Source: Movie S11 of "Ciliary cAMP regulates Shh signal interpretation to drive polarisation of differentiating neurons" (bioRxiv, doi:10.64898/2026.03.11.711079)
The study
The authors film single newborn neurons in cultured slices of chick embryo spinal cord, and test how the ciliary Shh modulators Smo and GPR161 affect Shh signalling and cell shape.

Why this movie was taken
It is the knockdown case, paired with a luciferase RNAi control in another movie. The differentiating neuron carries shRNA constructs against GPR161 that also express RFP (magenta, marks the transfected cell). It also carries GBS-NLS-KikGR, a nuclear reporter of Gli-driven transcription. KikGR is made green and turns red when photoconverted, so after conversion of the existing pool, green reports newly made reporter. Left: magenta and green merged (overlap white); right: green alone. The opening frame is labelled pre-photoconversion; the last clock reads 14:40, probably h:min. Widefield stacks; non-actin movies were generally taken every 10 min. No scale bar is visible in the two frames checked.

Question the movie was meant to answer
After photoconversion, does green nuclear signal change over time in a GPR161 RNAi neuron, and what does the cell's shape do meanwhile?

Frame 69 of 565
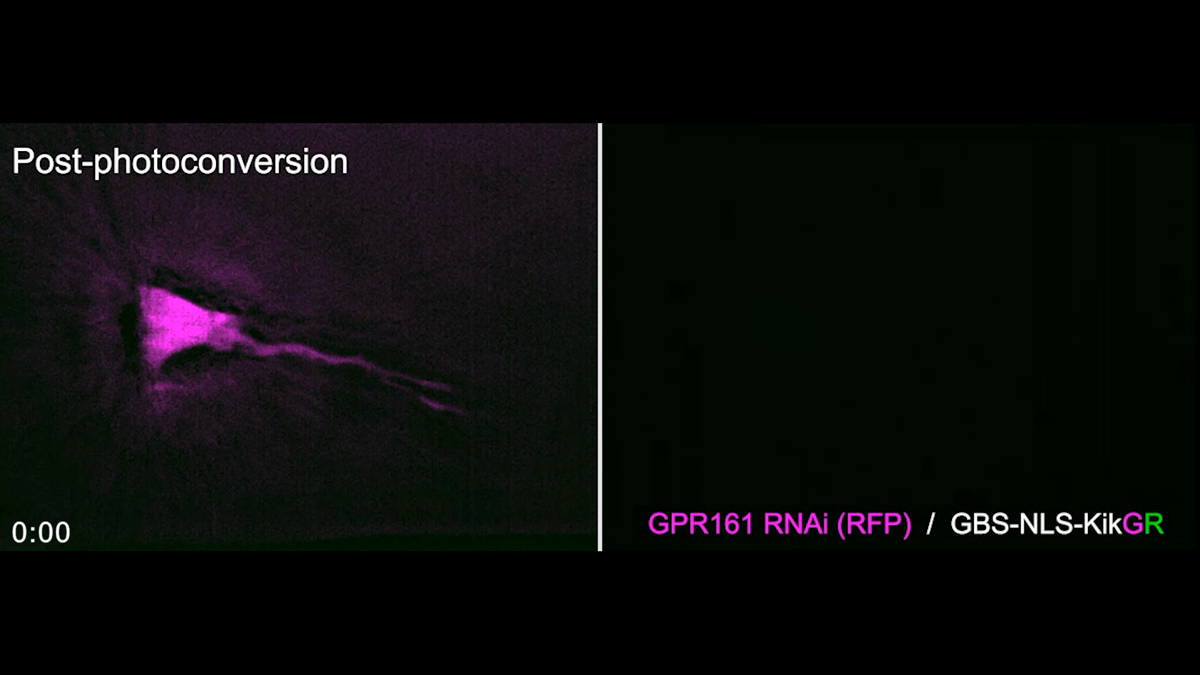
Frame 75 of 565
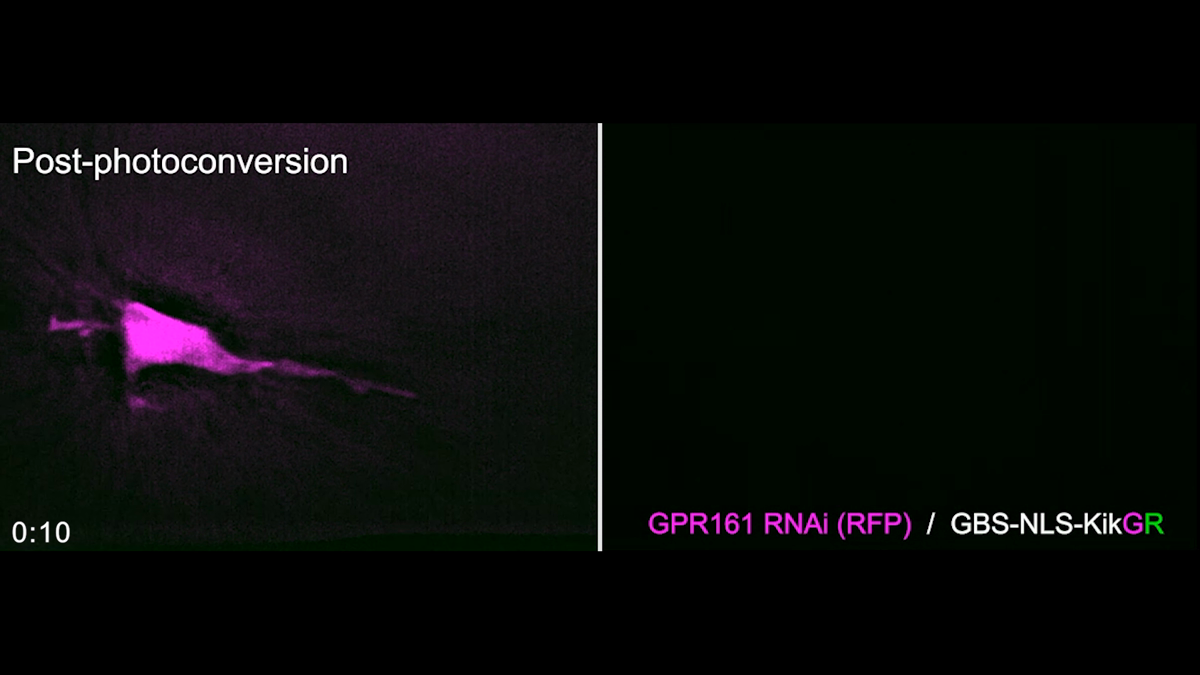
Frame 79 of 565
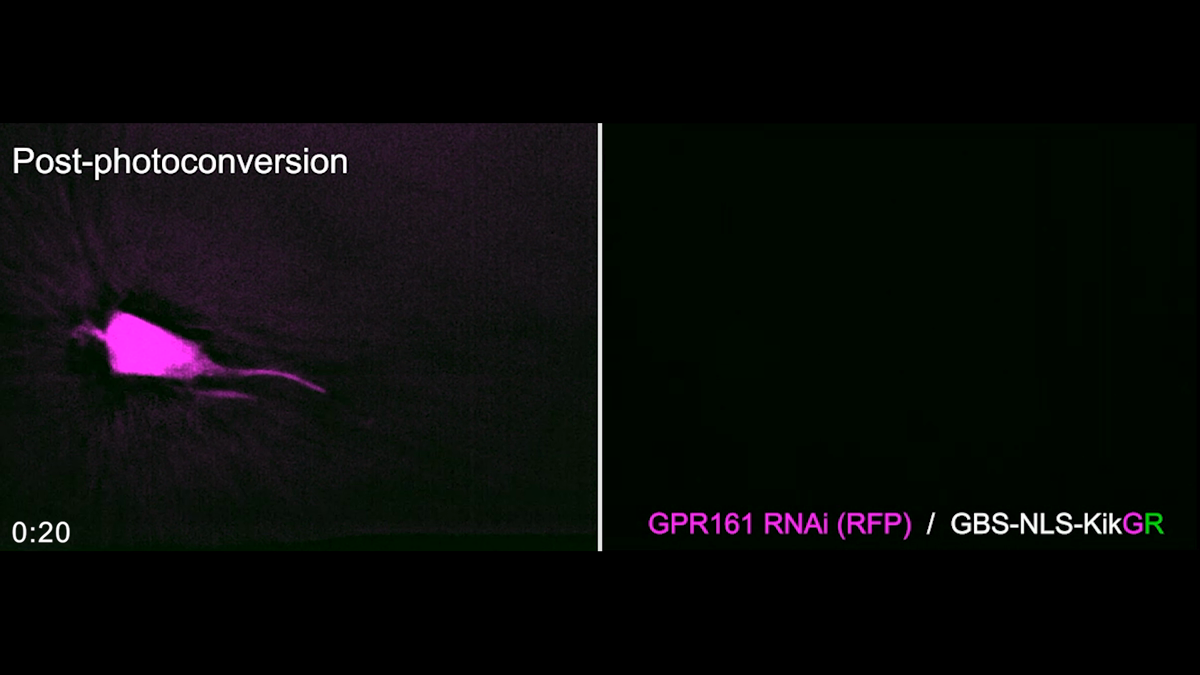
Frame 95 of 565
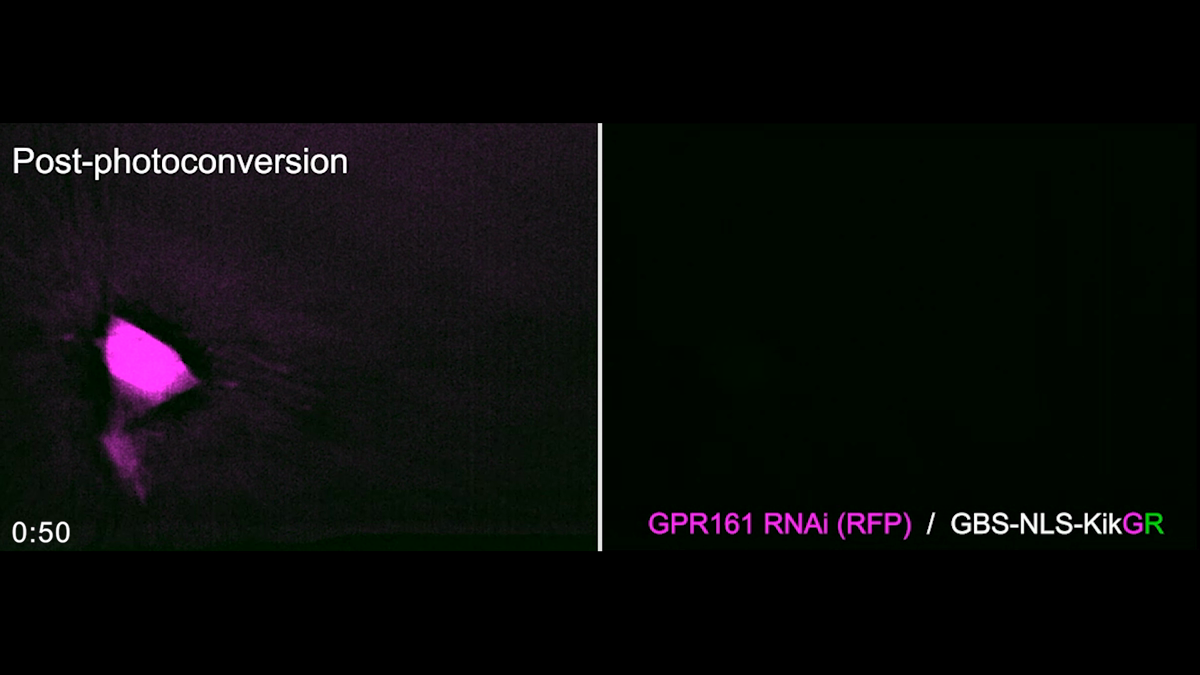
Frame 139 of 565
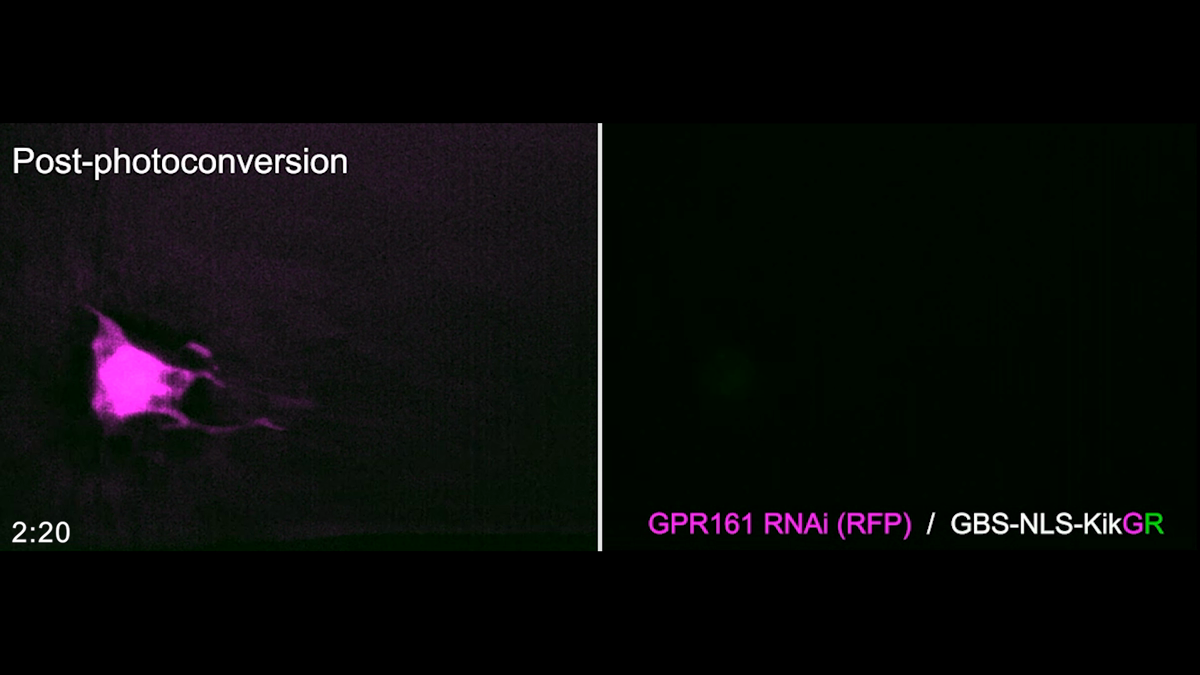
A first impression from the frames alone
Axonal pole and lower foot take turns, like a see-saw in polarity. Seen: when the axon fades at 0:50 the lower foot is wide and bright; from 1:00 to 2:20 axonal-pole processes extend and the foot fades; at 2:30 the axonal processes are gone and the foot is bright; at 3:00 a thin axonal process is back and the foot is faint. A similar alternation between opposite sides recurs from 12:20 to 14:20. Known: in other neurons, immature neurites compete for limited growth material before one becomes the axon. Inference: the knockdown neuron may have slipped from a polarised state into an oscillating, competing state, or contraction at one pole may push cytoplasm to the other. A tilting cell would bring the poles into focus alternately and mimic this.

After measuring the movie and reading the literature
Short-lived neuron projections partly take turns
In one newborn spinal-cord neuron with GPR161 knocked down, axon-side projections twice gave way to a lower one, but irregularly and with overlap, so this looks like unstable projections replacing each other rather than a true see-saw.

The test this claim needs most, summing each pole through the raw stack, could not be run, and no stage-matched control was found. What follows is one measured cell in a rendered movie.

The neuron carries shRNA against GPR161; the authors say this lowers ciliary cAMP and prevents a stable axon. Both claimed axonal-to-foot switches are in the pixels (2 of 2): axonal and foot signal are 4k and 72k at 0:50, 129k and 1k at 1:10, and 0.4k and 65k at 2:30. Only the 2:30 switch is a swap within one frame interval. Before 0:50 the axon had been shrinking for about 20 min with almost no foot.

Over 89 time points the poles are moderately anticorrelated (rho -0.40; step changes -0.36), and three of four sector choices pass a shift test. The claimed window gives -0.83, but it was picked for the effect. Several measurements go the other way: plain 60-degree bins give -0.07 for axonal versus foot and +0.10 for opposite sides, overlap is only slightly below chance and not significantly so at higher thresholds, summed signal is not conserved, and dominance lasts anywhere from 10 to 320 min. A periodic see-saw or cytoplasmic exchange is not supported.

Focus is a live rival. Background and soma sharpness do not jump at the early switches, but one process leaving the plane would not be detected, and the Methods do not say how stacks were displayed. The late recurrence is weaker still: the soma is blurred and the result depends on sector choice.

In the other knockdown movies strict alternation is seen in 0 of 2. S23 has one clear handover, with a third projection growing as two older ones retract; in S3 projections overlap for at least 40 min before the axon collapses. None of three luciferase controls alternates, but each began with a long axon.

The paper reports multiple transient, collapsing projections and arrows the foot and axonal processes of this cell together in Fig. 3B'. I found no mention of alternation, though supplementary figure pages went unviewed. Lin et al. 2026 already describe one-neurite-at-a-time growth before polarity.

My reading is serial replacement among unstable projections in this cell, a further case of known behaviour. A role for GPR161 in the alternation, and any mechanism, are untested.

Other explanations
1. Focus or tilt (about 20% as main cause of the early switches; about 50% for the late recurrence). For: plane selection unstated; blurred soma beside sharp processes late; all axonal processes vanish in one step at 2:30. Against: background correlation at the switches (0.40, 0.45, 0.39) equals the movie median 0.39; soma sharpness steady; sharpness unrelated to pole difference (rho 0.07). These exclude a jump of the whole plane, not one process leaving it in z; background correlation was also low at 0:00-0:20 (-0.06, 0.15).
2. Independent transient projections that rarely overlap (about 20%). For: weak exclusivity at higher thresholds, no conserved sum, no clear period, rho -0.07 with 60-deg bins. Against: negative step-change correlation in 4 of 4 wider sector choices.
3. Periodic oscillator, or cytoplasm pushed between poles (about 5%). Against: sum not conserved, no clear period. Soma RFP is saturated and actin and myosin were not imaged here, so exchange is untested.
4. One projection swinging round the soma: fits 2:50-5:00 and 14:00-14:30, not the 2:20-2:30 switch.

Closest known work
Nearest: PMC13538037 (Lin et al., Nature 2026; opened). In unpolarised cultured hippocampal neurons and embryonic cortical slices only one neurite extends at a time, with 25 +/- 7.5 min between extension and retraction phases, driven by ARP2/3 actin waves against actomyosin; axons leave this state. Same: one projection favoured at a time before a stable axon. Differs: mouse forebrain, many cells measured, not GPR161. Left as new: one chick spinal GPR161 knockdown cell with partial, aperiodic alternation after it already had an axon-like process.
PMC4805541 (eLife 2016; opened): stochastic actin waves and neurite competition in cultured rat neurons.
PMC5484694 (Nat Commun 2017; opened): a growing axon makes other neurites retract through Ca2+ waves and RhoA.
PMC7252506 (Sci Adv 2020, chick neural tube; search result only): cilium remodelling and Shh switch.

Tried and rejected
Repeated frames are only 5-frame holds. Whole-plane focus jumps: no sign at the switches. Regular oscillation: no clear period. Conserved exchange: not supported. First angular kymograph was contaminated by the on-screen label and redone with it masked. S23 quantification failed. Not run: raw-stack sums (not available), stage-matched controls (not found among movies opened), measurement of S3. Source text was opened in the first batch, so I was not blind to the authors' 'unstable projections'.

